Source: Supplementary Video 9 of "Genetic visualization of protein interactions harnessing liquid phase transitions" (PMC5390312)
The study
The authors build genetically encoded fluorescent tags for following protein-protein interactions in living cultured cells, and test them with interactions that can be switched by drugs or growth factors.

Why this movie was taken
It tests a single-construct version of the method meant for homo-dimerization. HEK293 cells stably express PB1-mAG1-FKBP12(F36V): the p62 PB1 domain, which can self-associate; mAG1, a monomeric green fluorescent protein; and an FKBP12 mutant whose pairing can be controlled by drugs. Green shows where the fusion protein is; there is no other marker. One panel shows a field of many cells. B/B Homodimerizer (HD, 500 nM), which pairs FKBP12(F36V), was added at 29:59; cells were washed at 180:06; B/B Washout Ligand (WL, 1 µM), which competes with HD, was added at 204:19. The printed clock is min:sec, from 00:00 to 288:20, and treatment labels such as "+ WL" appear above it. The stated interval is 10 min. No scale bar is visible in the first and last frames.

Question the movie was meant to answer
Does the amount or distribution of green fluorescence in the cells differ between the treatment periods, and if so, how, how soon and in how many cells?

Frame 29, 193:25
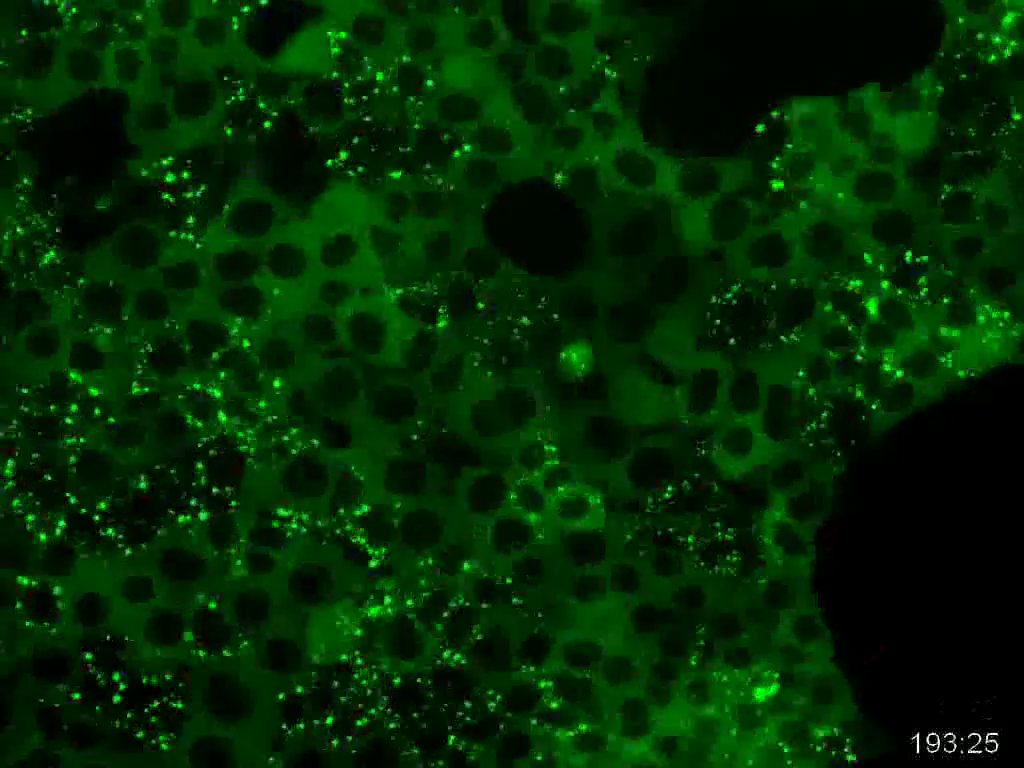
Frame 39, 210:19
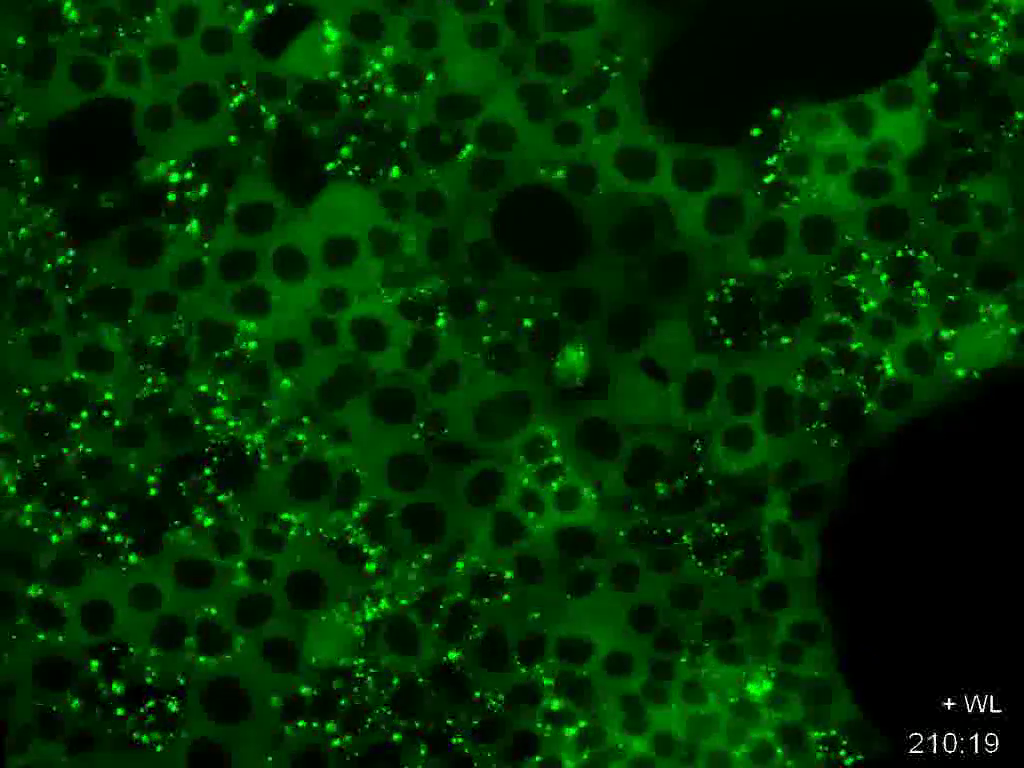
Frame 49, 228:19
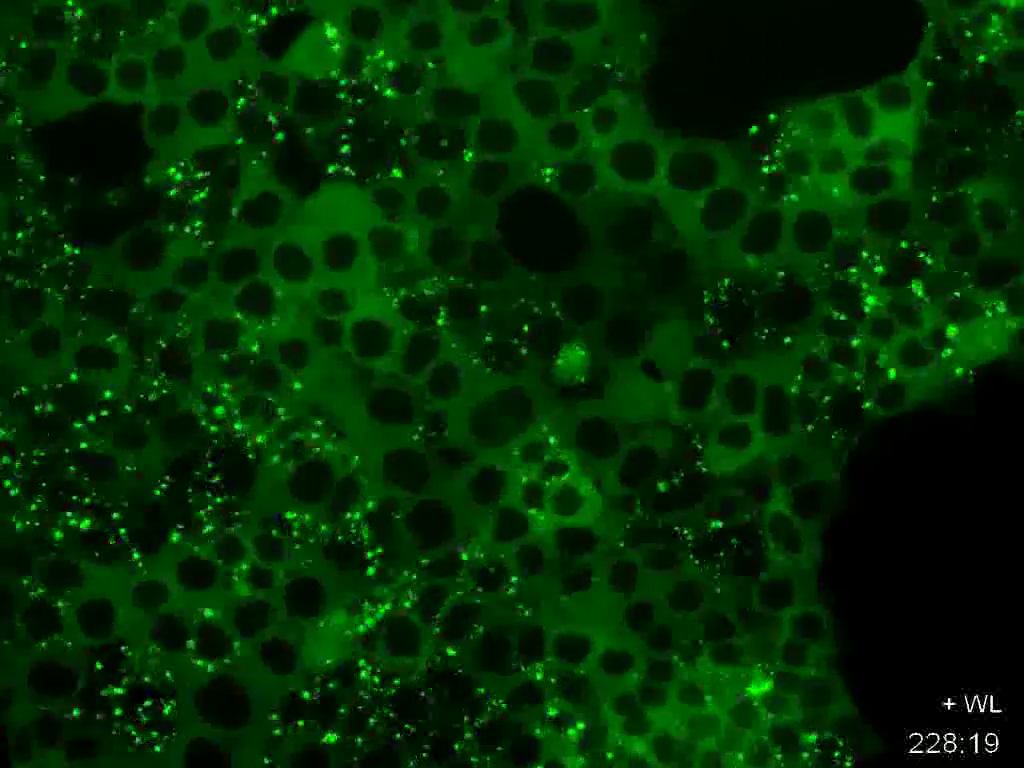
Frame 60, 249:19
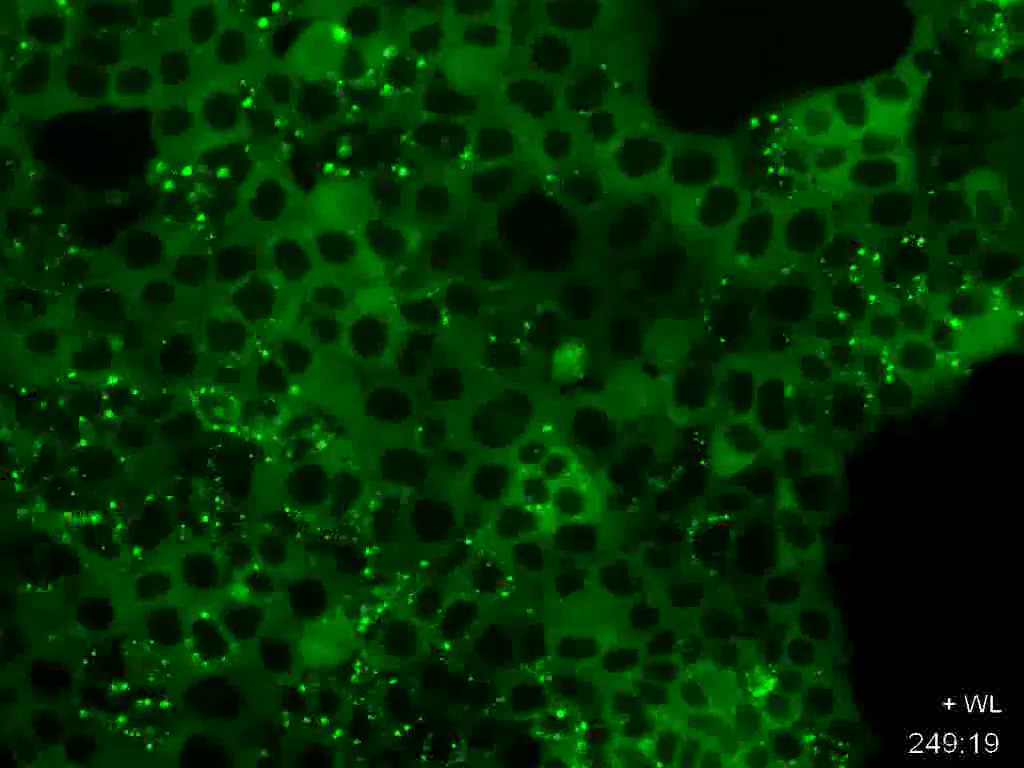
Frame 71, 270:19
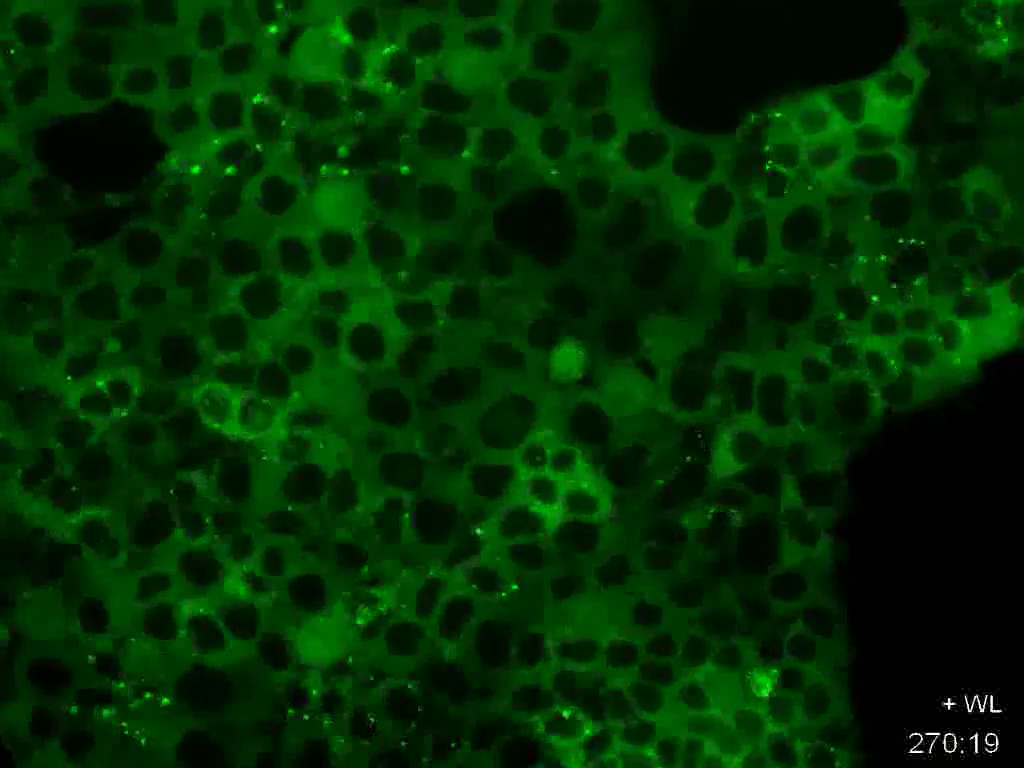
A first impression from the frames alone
Clusters resist washout and WL for about half an hour, then run down over about 40 minutes, each cell group at its own time. Puncta survive the wash and decline only slowly until about 231:19, although WL is labelled from about 204:19. From 237:19 they vanish progressively while smooth signal refills the cytoplasm. The central group and the cells right of centre clear by about 249:19, the left half between 249:19 and 270:19, and the cells beside the right-hand gap later still. This is much slower than the minutes-scale dissolution of PB1-based puncta by competitors in the study's other movies. A lag followed by a run-down fits a multivalent network that keeps its shape until too few HD bridges remain, with released arms rebinding locally. Slow WL entry, or delayed HD loss after the wash almost an hour earlier, would look the same. The lag matters for anyone using the tag to time the end of an interaction, because puncta may report a network threshold rather than current FKBP12 pairing.

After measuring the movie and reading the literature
Clusters outlast the antidote, then dissolve
After the pairing drug was washed out and its competitor added, the glowing protein clusters declined only slightly for about 35 minutes and then melted away over the next 30 to 40 minutes, a curve the authors already plotted and whose cause this movie cannot decide.

What cannot be tested comes first. The movie has no wash-only arm, no WL dose series and no independent measure of HD-bridged pairs. It can show when clusters vanish, not why they wait.

The cells carry a fusion that self-associates through PB1 and is crosslinked when HD pairs its FKBP12(F36V) arms. HD gathers it into droplets; wash and WL should release it.

In this one field the lag is real. Over distinct time points, puncta go from 533 just before WL to 430 at 231 min, then to 107 at 270 and 64 at 288 min. The best fit is a slow decline to a break at 241 min, then loss with a time constant near 20 min. Half the signal is gone 46-48 min after WL, at every threshold tried. It is not a perfect plateau: 22 of 37 tiles keep at least 80% at 225-234 min, 33 keep 60%, and 35 end below 20%. Brightness steps around 180-187 and 207-213 min blur the early part. Group timing is only partly as described: right-of-centre cells precede the left half and the top follows it, the right-gap cells match the left, and the central group lost most puncta before WL.

Smooth green in responding areas is flat late in the lag (median change 1.008 raw), then rises over 5% in 41 of 53 tiles, half-refilling within about 6 min of half puncta loss. An earlier impression that it kept falling came mainly from a brightening reference, and I withdraw it.

Does the tag itself create the lag? Evidence is split. AT-406 gives a delayed sigmoid. Nutlin-3 seemed to, but a third of its puncta pixels are clipped and Fig. 2c shows decline almost at once. Both clear within minutes, as did ERK2 droplets in one cell, though partners, doses and cell types differ. The likeliest account is therefore slow exchange of the tight HD ligand, or slow WL action, read through a cooperative droplet signal. Network rebinding and wash-only loss remain open.

The source already prints this curve: Fig. 6b shows the slow fall, shoulder and run-down, and the text says puncta disappeared within one hour. It also calls one AT-406 response slow, with loss complete at 90 min. STAT3 homoFluoppi puncta outlast cytokine washout by hours, and DisCo reports sigmoid condensate loss with dilute-phase gain. What is left is a modest caution about timing. A wash-only control and FRET during the lag would decide it.

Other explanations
1. Network threshold with local rebinding, as the main cause of lag length: about 25%. For: abrupt break, delayed sigmoid also for AT-406, no refill in most tiles during the lag (also expected if released arms rebind). Against: nutlin-3 puncta fall almost at once in Fig. 2c; a related scaffold clears quickly in one ERK2 cell. The decisive test (FRET or bleaching during the lag) is absent.
2. Wash alone, WL irrelevant: about 15%. For: puncta relative to neighbours decline from the wash (-0.0065/min over 187-232 min) and nothing breaks at WL addition. Against: nothing direct; no wash-only control. It overlaps with the preferred account, since both rest on slow HD loss.
3. Focus, drift or bleaching: under 5% for the run-down, more likely for details of the plateau. For: brightness steps; puncta fell without matching refill early. Against: Fig. 6b shows the same shoulder and fall; smooth green rises late in 41 of 53 tiles.
4. Uneven or late arrival of WL: about 5%. Group differences exist, but t50 has no left-right or up-down gradient (rho 0.02, 0.09).

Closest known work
NEAREST: PMC5390312 (source, opened): same experiment and same curve in Fig. 6b. Left as new: only the tile counts, two group differences and the smooth-green timing, from one field.
PMC5799161 (opened): STAT3 homoFluoppi; puncta peak 1 h after cytokine washout and fade by 8 h, while phosphorylation of tagged STAT3 takes over 8 h to go. Same: single-construct tag, late puncta loss after washout. Differs: dephosphorylation, no competing ligand.
PMC7985322 (DisCo, opened): FUS condensate loss fitted by a sigmoid, with simultaneous dilute-phase rise; CRY2olig condensates over 90% dissolved in 3 min. Differs: disruption by recruiting a blocker.
PMC6884555 (opened): Fluoppi p53/Mdm2/Mdm4 foci disrupted at 1 and 24 h; no fine kinetics in passages read.
PMC6290070 (opened): FKBP ligand review; no reversal time course in passages read.
PMC5561199 (opened): no match for washout. Others seen only as search results. I did not find a published F36V washout-ligand time course to compare; the search covers open papers only.

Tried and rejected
WITHDRAWN after checking: (a) 'the same lag appears with 2 of 2 other inhibitors' - nutlin-3 puncta are 34-40% clipped and Fig. 2c shows near-immediate decline, so 1 of 2; the nutlin t80/t50 of 0.69 is not reliable. (b) 'smooth green keeps falling until 222 min' - the ratio fell (median 0.935, 30 of 53 tiles down over 5%) but raw green barely changed (0.979; 21 down, 13 up) while the reference rose from 54.8 to 57.4, and across a steady interval it is flat. (c) 'droplets were not leaking' - narrowed, because puncta signal fell about 17% in the same interval.
REJECTED: single exponential from wash; central group cleared early by WL, and right-gap cells shown later than left; load, brightness or position predicting t50; smooth-green turn preceding puncta loss (differences at 15-50% include zero).
COARSENING untested: mean punctum area rises 10-18% at all four thresholds while counts fall 15-29%; merging, loss of small puncta and focus were not separated by tracking.
LIMITS: one field; tiles not cells; AT-406 clock jumps sampled unevenly.

